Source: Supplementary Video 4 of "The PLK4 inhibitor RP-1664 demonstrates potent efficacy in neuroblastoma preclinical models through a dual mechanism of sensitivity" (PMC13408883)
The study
The authors test RP-1664, an inhibitor of PLK4, a kinase that controls centriole duplication, in neuroblastoma cells and in non-cancer control cells, and follow live cells through mitosis with and without the drug.

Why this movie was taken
It is one of the example films of the 'normal' control line, RPE1-hTERT Cas9 TP53-WT (human). The supplement lists it as RP-1664-treated; the matching figure used 50 nM, added 24 h before imaging and kept on during it. One passage of the main text groups Videos 3-5 slightly differently, but Video 4 is a treated one in both. Live dyes: SPY555-Tubulin for microtubules (yellow) and SPY650-DNA for DNA (red). Centrosomes are not labelled separately. Single field, confocal high-content microscope, 40x water objective, 37 °C. The methods give one image every 4-5 min for about 6 h; this file has 19 frames, with no printed clock or scale bar, so its exact time span is unknown.

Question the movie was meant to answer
How do RPE1 cells treated with RP-1664 go through mitosis, and how are their microtubules and DNA arranged as they divide?

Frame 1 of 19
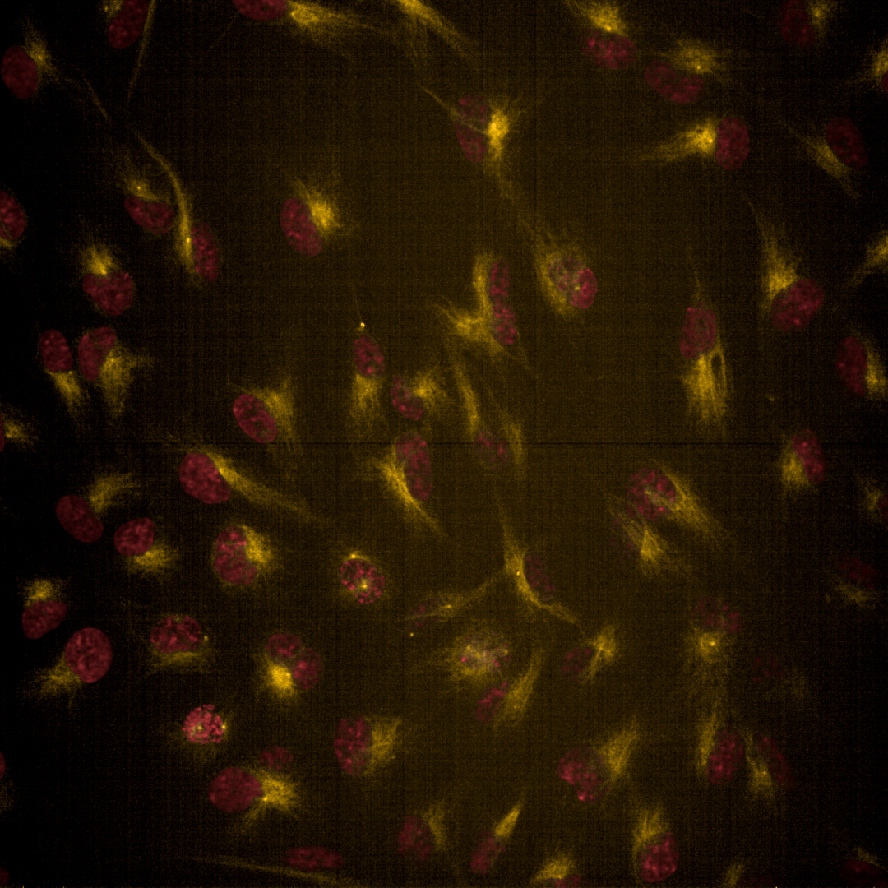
These are RPE1 cells, a non-cancer human line with working p53. In interphase, each normally grows its microtubules largely from one centrosome beside the nucleus. PLK4 licenses one new centriole beside each old one per cycle, so a cell enters mitosis with two centrosomes that organise two spindle poles. Blocking PLK4 leaves existing centrioles intact but stops their replacement, so they dilute out over successive divisions; partial inhibition can do the opposite, and RPE1 cells given an intermediate dose of another PLK4 inhibitor, centrinone B, gain extra centrosomes (PMC9236612). The movie asks whether cells that have probably had about a day in RP-1664 still build bipolar spindles and split their DNA evenly.

Most cells here are in interphase: their nuclei are smooth or finely mottled, and their microtubules fan from a dense patch on one side. At least two cells are probably in prophase. In one near the centre of the close-up, chromatin has condensed into clumps and tubulin is concentrated in two bright foci, one at the nuclear edge and one over the nucleus. The other, near the close-up's lower left, has thread-like chromatin and the same arrangement, one focus at the nuclear edge and one over the nucleus. Both therefore seem to have at least two separated microtubule-organising centres, the starting point for a bipolar spindle. Tubulin foci cannot show how many centrioles each contains, and two close together would look like one.

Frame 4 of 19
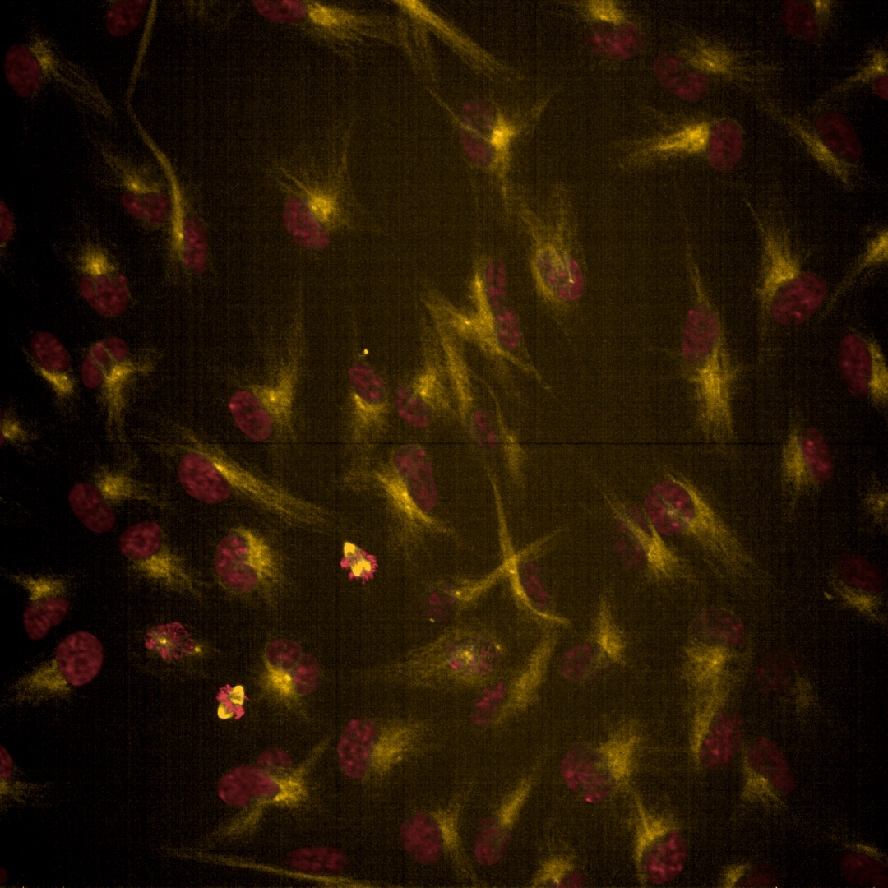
Two cells have crossed from prophase into prometaphase, and they are building different spindles. The lower cell went first; its two tubulin foci gave way within one frame step to a compact spindle with two bright poles, so the spindle probably inherited its poles from those organising centres. The central cell followed one frame later with three. Just before its spindle formed, the tubulin over its nucleus had resolved into two adjacent foci, besides the one at the nuclear edge. Its spindle now has one pole at one end and a broad, two-lobed mass at the other, so it is probably starting out with three poles, two of them still close together. Nuclear envelope breakdown, not labelled here, probably let microtubules reach the chromosomes. In both cells the chromosome arms still bristle outward and no tight plate has formed.

A third cell, to their left, is in prophase: its interphase microtubule array has faded and its chromatin has condensed into threads. Two frames ago it had three tubulin foci around its nucleus; two of them then moved together, and it now shows two. Bringing extra organising centres together before the spindle forms is one way a cell can still reach two poles.

Under RP-1664, then, two of these three cells showed a third focus before spindle assembly. Each could be an extra centrosome, a split one or a fragment of pole material, which tubulin cannot tell apart.

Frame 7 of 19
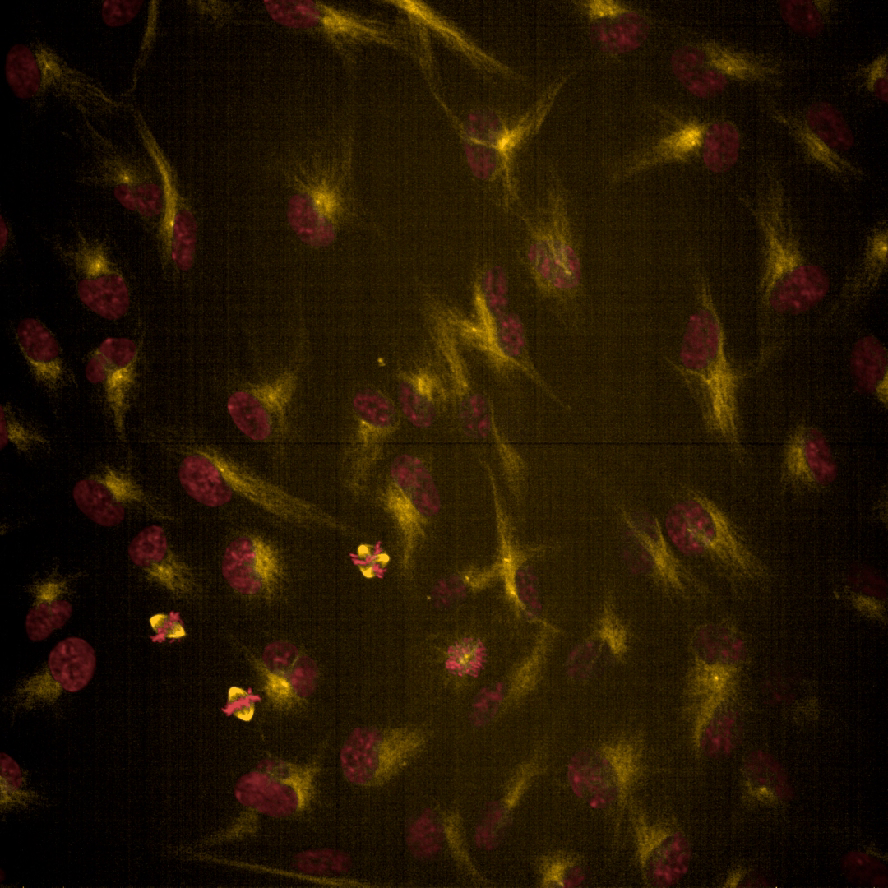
The central cell has opened its spindle into a clear three-pole form. Its two neighbouring poles moved apart over the first of these steps, and three bright poles now stand at the corners of a triangle with chromosome arms lying in the gaps between them. Chromosomes pulled toward three poles cannot settle on one plate. An extra centrosome could explain this, since partial PLK4 inhibition can amplify centrioles in RPE1 cells (PMC9236612), but a fragmented pole or a previous failed division would look similar.

The lower cell has meanwhile aligned its chromosomes into a plate between two poles. It holds there without separating them, with a few arms still protruding. The left-hand cell, which had three foci in prophase, went on to a two-pole spindle and is still gathering its chromosomes, so its early third focus did not become a separate pole.

A fourth cell, to the right of these, has rounded and condensed its chromosomes. Its two tubulin foci were far apart, one over the nucleus and one at its edge. For two frames only one could be made out, and now two small foci sit side by side among the chromosomes. This is not necessarily a failing spindle: in the untreated companion film, a cell draws two separated foci together in the same way just before building a two-pole spindle.

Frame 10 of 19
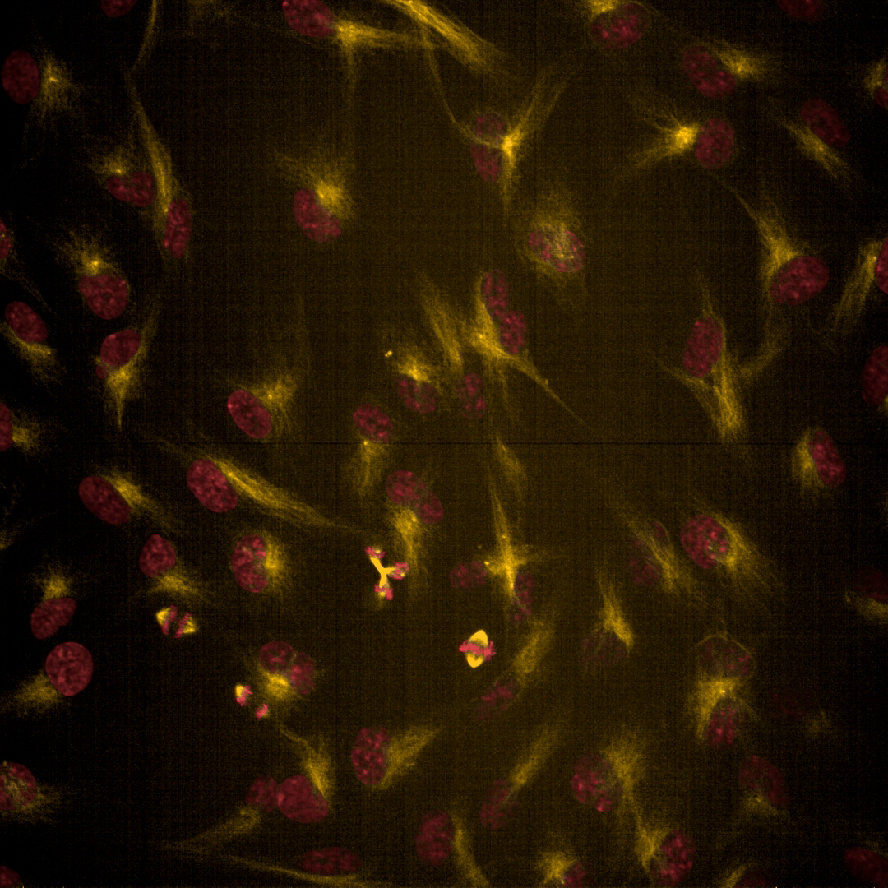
The central cell has split its chromosomes three ways. It entered anaphase after holding three clear poles for about three frames, and chromatin moved to each pole. In the first anaphase frame a clump of chromatin trailed between the poles after the main masses had left, so at least some chromosomes lagged, perhaps attached to more than one pole. Tubulin then shifted from the poles into a Y-shaped central spindle joining the three masses. Its arms have since narrowed, probably as furrows compact them, though the membrane is unlabelled. The checkpoint monitors kinetochore attachment rather than pole number, so three poles need not block anaphase. Each mass probably holds an unbalanced chromosome set, as multipolar divisions nearly always gave in other human cell lines (PMC2289843).

The lower cell, first into prometaphase, held its plate longer and separated two masses only in the last step. One has a much brighter tubulin cap, though a tilted spindle could cause this. The left-hand cell has just begun anaphase, with two parallel chromatid sets.

The fourth cell turned its two close foci into a short spindle ringed by chromosomes, then lengthened it between two poles, and the chromosomes are now gathering at its equator. Two- and three-pole divisions thus coexist under the drug.

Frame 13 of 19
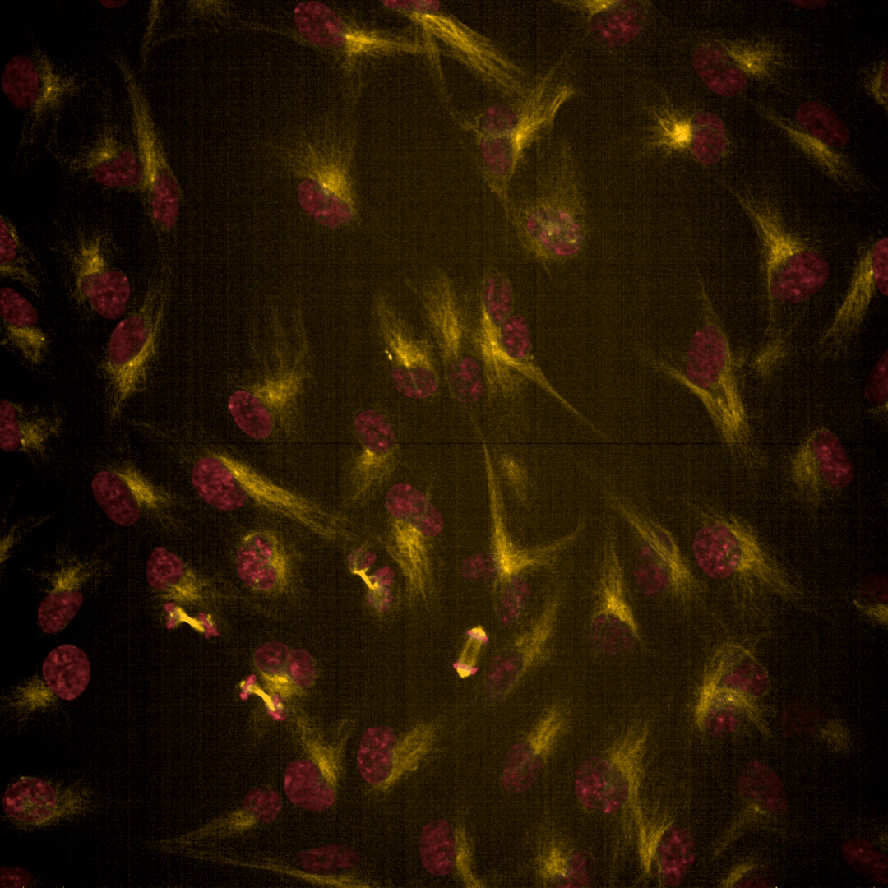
The three-way division is turning into a two-way one. Soon after the last note, the central cell's Y-shaped central spindle became a single bundle, with one chromatin mass at one end and two side by side at the other. The two neighbouring masses first had one bright tubulin focus each; these merged within a frame into a single focus that now lies at the bundle's end. The two masses therefore seem to share one cytoplasm and one organising centre. The lost arm probably never held a complete furrow, which weakens my idea that furrows were compacting all three. The likely result is two daughters, one holding two chromosome sets, with uneven genomes; without a membrane label I can't confirm this. The masses are now dimmer and rounder, as chromatin decondenses and nuclei re-form.

The lower and left-hand cells moved from anaphase into telophase over about two frames: a broad set of interzone microtubules between two chromatin masses first appeared, then gathered into a dense bundle, probably as furrows tightened.

The fourth cell kept its plate until the last step, then separated two compact sets to opposite poles without an obvious lagging chromosome. Its short early spindle therefore delayed neither bipolarity nor anaphase for long, so RP-1664 still permits orderly two-way segregation here.

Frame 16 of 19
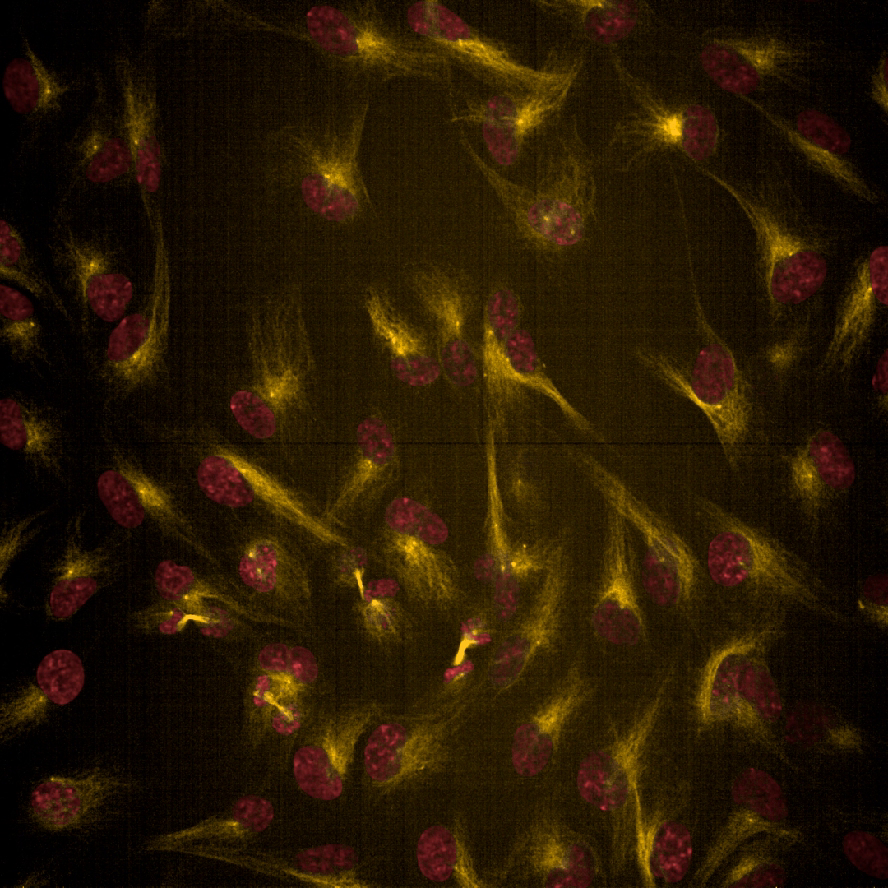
The four divisions are leaving mitosis, dismantling spindle microtubules and rebuilding interphase arrays. In the central cell, the single bundle has thinned and shortened into a narrow intercellular bridge, probably the midbody region. It still links one faint nucleus to the two on the other side, which have stayed separate. That strengthens the case for one binucleate daughter from the three-pole spindle, though abscission isn't visible. A microtubule fan has grown over one of the paired nuclei from the place at the bridge's end where their two foci merged, so the merged organising centre is probably nucleating it. In other human cells centrioles also travel to the bridge, though not in every division or line (PMC2893098). The other paired nucleus has a small lobe beside the end of the bridge.

The fourth cell's spindle collapsed within a frame into one dense interzone bundle, while its pole caps shrank. One chromatin set is still compact and tilted, while the other is already spreading into two lobes around a tubulin focus, so the cell is in telophase, behind the others.

The lower cell's bridge tubulin has weakened. The left-hand cell's bridge has shrunk but stays bright. In both, fine microtubules are spreading around the re-forming nuclei. One of the lower cell's chromatin masses looks lobed, so its nucleus may be re-forming unevenly.

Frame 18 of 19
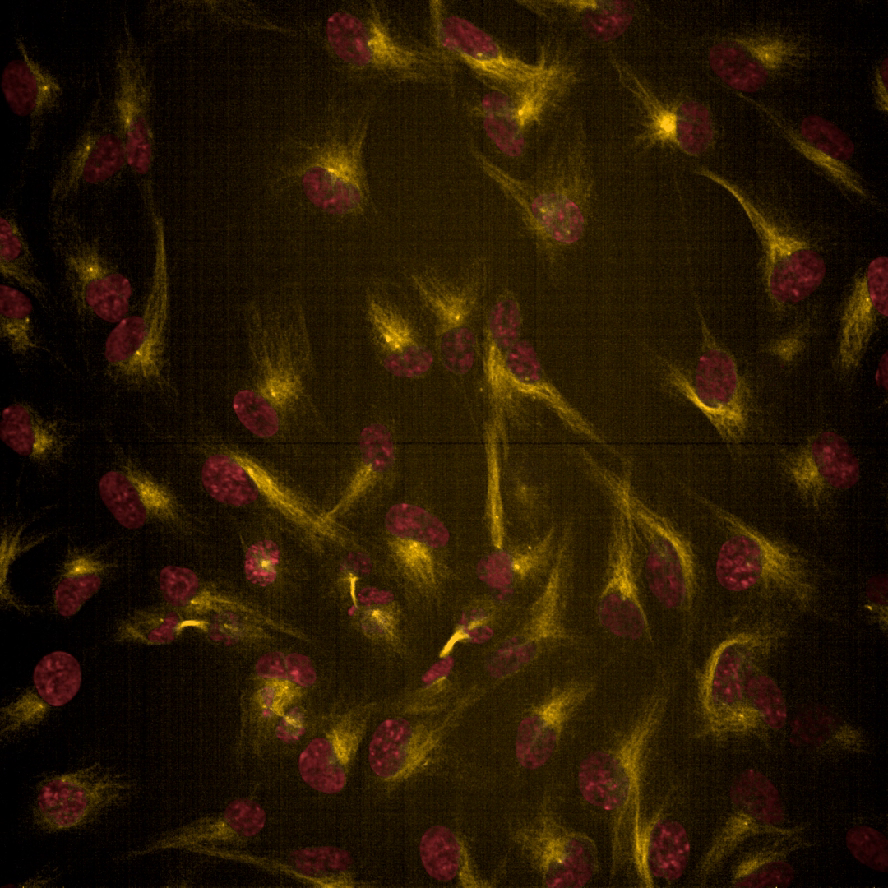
A fifth cell, left of the bridged central cell, is entering mitosis. It has dismantled its interphase microtubule array as its chromatin condensed into separate clumps, so it is in late prophase or just past it. Two frames ago it had two tubulin foci, one at the nuclear edge and one over the nucleus; they came together within a frame, and now one bright focus sits amid the chromosomes. That could be a monopolar start or two poles close together or stacked. The fourth cell, and a cell in the untreated film, drew their foci together like this and still went bipolar, so it should not be called monopolar yet.

The fourth cell has pushed its chromatin sets farther apart, and its interzone bundle has thinned slightly into a bridge, consistent with furrow closure and daughters moving apart. Its upper set, already lobed, is opening into rounded lobes as it decondenses.

The central cell keeps its bridge, so abscission is not evident. The lobe of the paired nucleus beside the bridge stretched along it and has now separated as a small DNA body at the bridge's end. This may be a micronucleus, perhaps from a missegregated chromosome, though a thin link to the nucleus could be out of focus. The fan's focus has moved away from the bridge, which supports a separate organising centre. The lower cell's bridge tubulin has faded further, while the left-hand cell's remains bright.

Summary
RPE1 cells rebuild their microtubules from interphase arrays into spindles, then back again. PLK4 normally supplies the centrioles that help define two poles. Under RP-1664, four cells went through mitosis. The lower and central cells were in prophase in frame 1, and the left-hand cell by frame 2. The lower and fourth cells showed two tubulin foci; the central and left-hand cells each showed three in frame 2. Three cells built two-pole spindles, aligned their chromosomes and separated two sets: the lower and left-hand cells around frame 10, the fourth by frame 13. In the left-hand cell two of the three foci came together first (frames 2-4). The central cell had three poles, two close together in frame 4 and all clear from frame 5, and split its chromatin three ways at frame 8. Its microtubules then merged into one bundle joining one mass to two (frames 11-18). By frame 18 nuclei were re-forming and a fifth cell was entering mitosis.

The last frame repeats the one before. If no images were skipped, the 17 real steps of 4-5 min make about 68-85 min. From first visible spindle to anaphase took five steps (20-25 min) in the central, left-hand and fourth cells and eight (32-40 min) in the lower cell. The interval is unconfirmed.

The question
The movie partly answers it. RP-1664-treated RPE1 cells condense their DNA, assemble spindles, enter anaphase and re-form nuclei without visible prolonged arrest. Three of four followed cells did so with two poles and apparently two-way segregation: frame 7 shows the lower and left-hand spindles, frame 10 their anaphases and the fourth cell's plate, and frame 16 telophase bundles. The central cell divided abnormally through three poles, with chromatin lagging between them (frames 5-10). The fifth cell's pole number is unresolved (frame 18). In the untreated film (Video 3) three cells followed from early mitosis all divided through two poles, one of them four steps after its spindle appeared; two cells in the other treated film (Video 5) also did, after five. These few cells cannot give a frequency or pin the three-pole division on the drug. Centriole number, the direct readout of PLK4 activity, is unseen.

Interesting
1. The three-pole division probably yields one mononucleate and one binucleate daughter. Two nuclei stay paired at one bridge end, their two pole foci merge into one (frames 11-12), and a small DNA body separates from one nucleus beside the bridge (frames 16-18). I am fairly sure of the pairing, less so of the shared cytoplasm. A membrane marker, a centriole marker such as centrin, and longer tracking would test this, and show whether p53 arrests the daughters.

2. A third tubulin focus had two fates: it joined another in the left-hand cell, giving two poles, and became a separate pole in the central cell. Partial PLK4 inhibition gives extra centrosomes in RPE1 cells (PMC9236612), so these could be extra centrosomes that one cell clustered and the other did not, but split or fragmented poles would look alike. The three foci are clear; their nature is not. The three poles did not visibly delay anaphase: the central cell took as many steps as two of the two-pole cells, and the lower cell was the slow one. Centrin with pericentrin, in many cells, would test this.

3. Some interphase cells seem to have paired or lobed nuclei. One beside the lower cell has two next to a single dense tubulin patch from frame 1 to frame 18. This may record an earlier failed division, which could also supply extra centrosomes, but overlapping cells are possible. I am moderately sure. Membrane and centriole labelling, DNA-content measurement and filming from drug addition alongside untreated cells would distinguish these.

